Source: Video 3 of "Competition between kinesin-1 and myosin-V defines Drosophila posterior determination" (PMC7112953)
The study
The authors ask how the microtubule motor kinesin-1, the actin motor myosin-V and cortical microtubules affect where oskar mRNA/Staufen particles sit in the fly oocyte, using mutants, overexpression and light-controlled protein recruitment.

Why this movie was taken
It checks the optogenetic tool. The germline expresses LifeAct-HA-SsrA (binds actin), Klp10A-GFP-SspB (a kinesin-13) and EMTB-3XTagRFP, a microtubule label, the grey signal here. Blue light (488 nm) makes SsrA and SspB bind, bringing Klp10A to the actin cortex. Dissected egg chambers in oil were kept dark for at least 20 min, then a 15 x 15 µm region at the lateral cortex was repeatedly stimulated and TagRFP imaged by confocal (561 nm) after every two stimulation cycles. One panel: a zoom of the area boxed in Video 2, apparently the stimulated region. The printed clock runs from 0 to 661 s; some file frames are repeats. No scale bar; exact oocyte stage not stated.

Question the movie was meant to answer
Does the microtubule label change in the stimulated area during Klp10A recruitment, and if so, how, where and when?

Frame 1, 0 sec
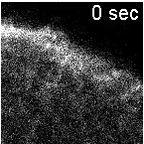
The oocyte holds a dense layer of microtubules against its lateral cortex: EMTB, which binds along microtubules, is concentrated in a broad band under the cell surface and falls to a weaker, diffuse signal in the cytoplasm. The band is uneven, strongest at one end of the field and patchier along the rest. Individual filaments are not resolved in this noisy image, so the label reports local microtubule density, plus some unbound probe. The follicle cells that should lie outside are dark because only the germline expresses the marker.

From other work, many oocyte microtubules are anchored by their minus ends at the anterior and lateral cortex, through Shot and Patronin, and grow inward. Kinesin-1 walks toward their plus ends, carrying oskar/Staufen away from the cortex, while myosin-V on cortical actin favours retention. Cortical microtubules could therefore tip this contest by giving kinesin-1 tracks to work on.

The experiment tests whether that layer can be removed locally. Klp10A, a kinesin-13, peels tubulin from microtubule ends rather than walking; blue light should tether it to LifeAct-marked actin. After dark adaptation, Klp10A is presumably still largely untethered, though it is not imaged here. This frame therefore serves as the baseline, with the cortical array still in place.

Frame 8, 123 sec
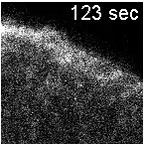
The cortical microtubule array is still standing after about two minutes. EMTB remains concentrated in a continuous band beneath the oocyte surface, strongest at the same end, with no gap. The label in the middle of the band rises slightly by 41 s, then slips back by about 10% by 123 s. The cytoplasm beneath follows the same rise and fall, so this could be the very start of polymer loss but does not yet show it.

If stimulation began near time zero, recruitment itself is unlikely to be the slow step. In a companion recording of the same tool (Video 1), whole-field light moves Klp10A onto actin-rich structures within about 2–6 s; here Klp10A is not imaged. Kinesin-13s remove tubulin from filament ends, and in flies Patronin protects minus ends from Klp10A (PMC4943857), so a dense array may offer few vulnerable ends. EMTB could also stabilise it slightly. Alternatively, too little Klp10A has accumulated under local stimulation, or shortening is being offset by regrowth.

The cortex just outside the stimulated box, seen in the wider view (Video 2), does not dim over these two minutes, so imaging alone has caused little obvious bleaching.

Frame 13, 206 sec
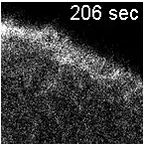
The cortical microtubule array still holds at nearly three and a half minutes: EMTB forms an unbroken band under the oocyte surface, densest at the same end. Between 123 and 206 s the middle of the band loses only about 4% and the cytoplasm beneath it a similar share, a slow slide too small to call depolymerisation by itself. The densest part of mid-band lies one and a half to two and a half micrometres in from the surface, and it is still in place.

Tethered Klp10A may be able to reach that depth. In the companion recording of the tool (Video 1), light brings Klp10A to the membrane and also to a mesh of filaments, presumably actin, extending micrometres into the oocyte. If the same happens here, ends could be attacked throughout the band and below it, and loss need not begin at its outer side. Regrowth, or microtubules drifting in from unstimulated cortex, could still be masking early removal.

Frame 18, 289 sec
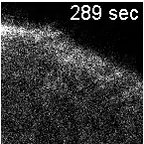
The oocyte is now losing label from its cortical microtubule layer. EMTB in the middle of the band falls by about 17% between 206 and 289 s, much more than in the previous interval, with the step between 247 and 289 s the largest. The densest end dims too, by about 10%, and the cytoplasm just below the band by about 6%.

Polymer loss is the likely reading, with tethered Klp10A shortening filaments faster than they regrow. In the wider view (Video 2), cortex just posterior to the stimulated box and cytoplasm in mid-oocyte keep their label over this interval, so general bleaching from imaging does not explain the fall. The oocyte surface stays in place, so movement of the cortex does not explain it either. Bleaching of the probe by the blue light itself, inside the box, remains possible.

The weakening spans the band from about half a micrometre below the surface to its inner margin. That pattern fits Klp10A held on actin throughout this depth, or loss of long stretches of filament after attack at a cortical end; individual filaments are not resolved.

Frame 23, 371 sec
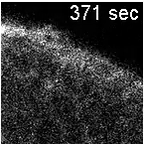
The cortical microtubule array holds at its reduced level past six minutes. EMTB in the middle of the band is nearly the same at 289, 330 and 371 s, about a quarter below its level over the first two minutes. The loss seen by 289 s has therefore persisted, without progressing over this interval. The band is still continuous and the densest end remains brightest.

The outer edge of the band stays where it was, so the cortex has not visibly moved or withdrawn.

A pause after loss suggests a temporary balance. Tethered Klp10A may have removed the most vulnerable filaments, leaving those with protected minus ends, while regrowth offsets further trimming. The label freed from lost polymer does not build up beneath the band, where the signal drifts slightly down; released probe could diffuse away into a large oocyte, so this does not argue against depolymerisation. Blue-light bleaching that is briefly matched by fresh probe entering the box would look similar.

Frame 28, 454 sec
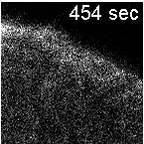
The cortical microtubule layer starts to lose label again. EMTB in the middle of the band falls by about 10% between 371 and 454 s, mostly by 413 s, and the densest end falls by a similar share across both images. Mid-band still stands clearly above the cytoplasm.

The cytoplasm just under the band dims by about 8%, so the band fades hardly more, in proportion, than what lies beneath it. That leaves two readings. Tethered Klp10A may be removing microtubules from both layers, since many also run through the oocyte cytoplasm. Alternatively, blue light may be bleaching EMTB throughout the box. In vitro, the related ensconsin/MAP7 microtubule-binding domain holds microtubules with only micromolar affinity (PMC10908866), so bound and free probe probably exchange and would bleach together.

In the wider view (Video 2), neighbouring cortex and mid-oocyte cytoplasm do not dim over this interval, so the cause acts locally, at the illuminated site. Even fading with no gap fits many filaments being shortened a little while regrowth lags behind.

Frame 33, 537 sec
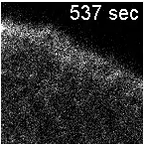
The cortical microtubule layer keeps thinning slowly but has not been cleared. EMTB in the middle of the band falls by a further 9% or so between 454 and 537 s, in two successive steps. It is now nearly 40% below its level over the first two minutes. The densest end is about level over this interval, at the lower level it had reached by 454 s, and it remains the brightest part.

All of this field lies in the stimulated region, so the persistent end is not an untreated control. It faces the anterior corner of the oocyte, where microtubules are densest in the wider view (Video 2), so it may hold because it starts with more polymer or receives filaments from the neighbouring anterior cortex; light may also be weaker near the box edge.

The cytoplasm under the band falls by a similar share, and no build-up of released EMTB is evident. This fits microtubule loss through the depth of the stimulated area, or local bleaching by blue light. The surviving band suggests that, if Klp10A is trimming it, regrowth or protected ends still sustain much of the array.

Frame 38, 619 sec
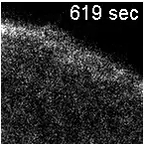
The cortical microtubule layer declines only slightly over this interval. EMTB at 578 and 619 s forms a continuous band under the oocyte surface, its middle within about 3% of its level at 537 s. The earlier loss has not been regained: mid-band remains about 40% below its level over the first two minutes. The densest end is also level, and the cytoplasm beneath the band drifts down by about 5%.

The array has thus gone down in steps with pauses, and after ten minutes a substantial layer is left. If Klp10A is tethered, the slowing suggests that removal is now nearly matched by regrowth, or that what remains is mostly filaments with Patronin-protected minus ends. A balance between local bleaching and arrival of fresh probe would also slow in this way, and the image cannot tell these apart.

The surface of the oocyte has not visibly pulled back, so the cortex itself seems intact while its microtubules thin.

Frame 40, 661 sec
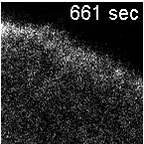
The oocyte still keeps a cortical microtubule array at the end of the movie, but a much thinner one. EMTB forms a continuous band under the surface, densest at the same end, and hardly changes between 619 and 661 s. Averaging the last four images against the first four, mid-band has lost about 40% of its label.

The loss reaches deep. About 30% is gone within a micrometre of the surface, 40–47% at one to three micrometres and about a third in the cytoplasm just below, falling to some 15% at eight to ten micrometres. There is no abrupt collapse, no cleared patch and no front spreading inward from the membrane.

In the wider view (Video 2), cortex on either side of the stimulated box keeps its label within a few percent, and cytoplasm beyond it does not dim. The decline is therefore local and not general bleaching or drift. Tethered Klp10A trimming filaments, with regrowth and protected minus ends sustaining the rest, is the likely cause. Because band and subcortical cytoplasm fade in nearly equal proportion, blue-light bleaching of the probe may contribute; the same stimulation without Klp10A would separate them.

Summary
The oocyte starts with a dense microtubule layer beneath its lateral cortex, reported by EMTB. From other work, Shot and Patronin anchor minus ends there (PMC4943857), and the filaments give kinesin-1 tracks for carrying oskar/Staufen away from the cortex. Blue light should tether Klp10A, which removes tubulin from filament ends, to actin. In a companion recording (Video 1) tethering takes about 2–6 s and reaches filaments well below the membrane as well as the cortex.

The layer rises slightly at 41 s, slips back by 206 s, and then falls in steps: about 17% between 206 and 289 s, a pause to 371 s, about 10% more by 454 s and 9% more by 537 s, then near-levelling. By the end mid-band has lost about 40% of its early label and the densest end, which faces the anterior corner, about a quarter. The band stays continuous. Partial, local polymer loss by Klp10A, with regrowth and protected minus ends sustaining the rest, is the likely reading.

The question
Yes, the microtubule label changes: it decreases, partly and gradually, through the stimulated area. The decline is slight to 206 s, clear by 289 s and nearly level after about 540 s. It spans the band, is strongest one to three micrometres in (40–47%), is about a third in the cytoplasm just below and fades to some 15% at eight to ten micrometres. No gap opens and no front moves inward from the membrane.

The wider view (Video 2) provides the control: cortex just anterior and posterior to the box changes by only a few percent after the first image and the cytoplasm beyond does not dim, so the loss is confined to the stimulated area. One distant stretch of lateral cortex does dim by 13–20%, perhaps from focus. General bleaching is therefore not the cause, but blue-light bleaching of EMTB inside the box is not excluded, because band and subcortical cytoplasm fade almost in proportion. In Video 4, whose caption set states identical light settings, RFP-Staufen in the box rises about 1.7-fold. That fits loss of kinesin-1 tracks and argues that the light does not simply destroy red label, but accumulation could hide some bleaching. A no-Klp10A control would settle it.

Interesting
1. The cortical array has a dense inner sublayer. Early on, mid-field EMTB peaks about two micrometres below the surface; this peak fades most, leaving a flatter, thinner band. Filaments may overlap there, losing polymer when cut back at their cortical ends or when attacked by Klp10A on deeper actin. Confidence in the fading is high, in the cause low; an actin marker with Klp10A imaged together would test it.

2. One small cortical patch, toward the posterior end of the field, stays at the same place within about half a micrometre for eleven minutes. It fades by about a third, roughly as its surroundings do, so it marks a stable site and not one that resists Klp10A. It could be an anchoring site or a fold in the cortex; co-imaging Patronin or Shot with EB1 comets would distinguish these.

3. A faint cytoplasmic cluster below the band keeps nearly the same position to about 371–454 s and is much weaker afterwards. It stands out more than randomly chosen spots in the cytoplasm. It suggests a small microtubule cluster away from the cortex, little local flow, and loss beneath the band too. Confidence is moderate that it is real, low on what it is; less noisy imaging would test it.

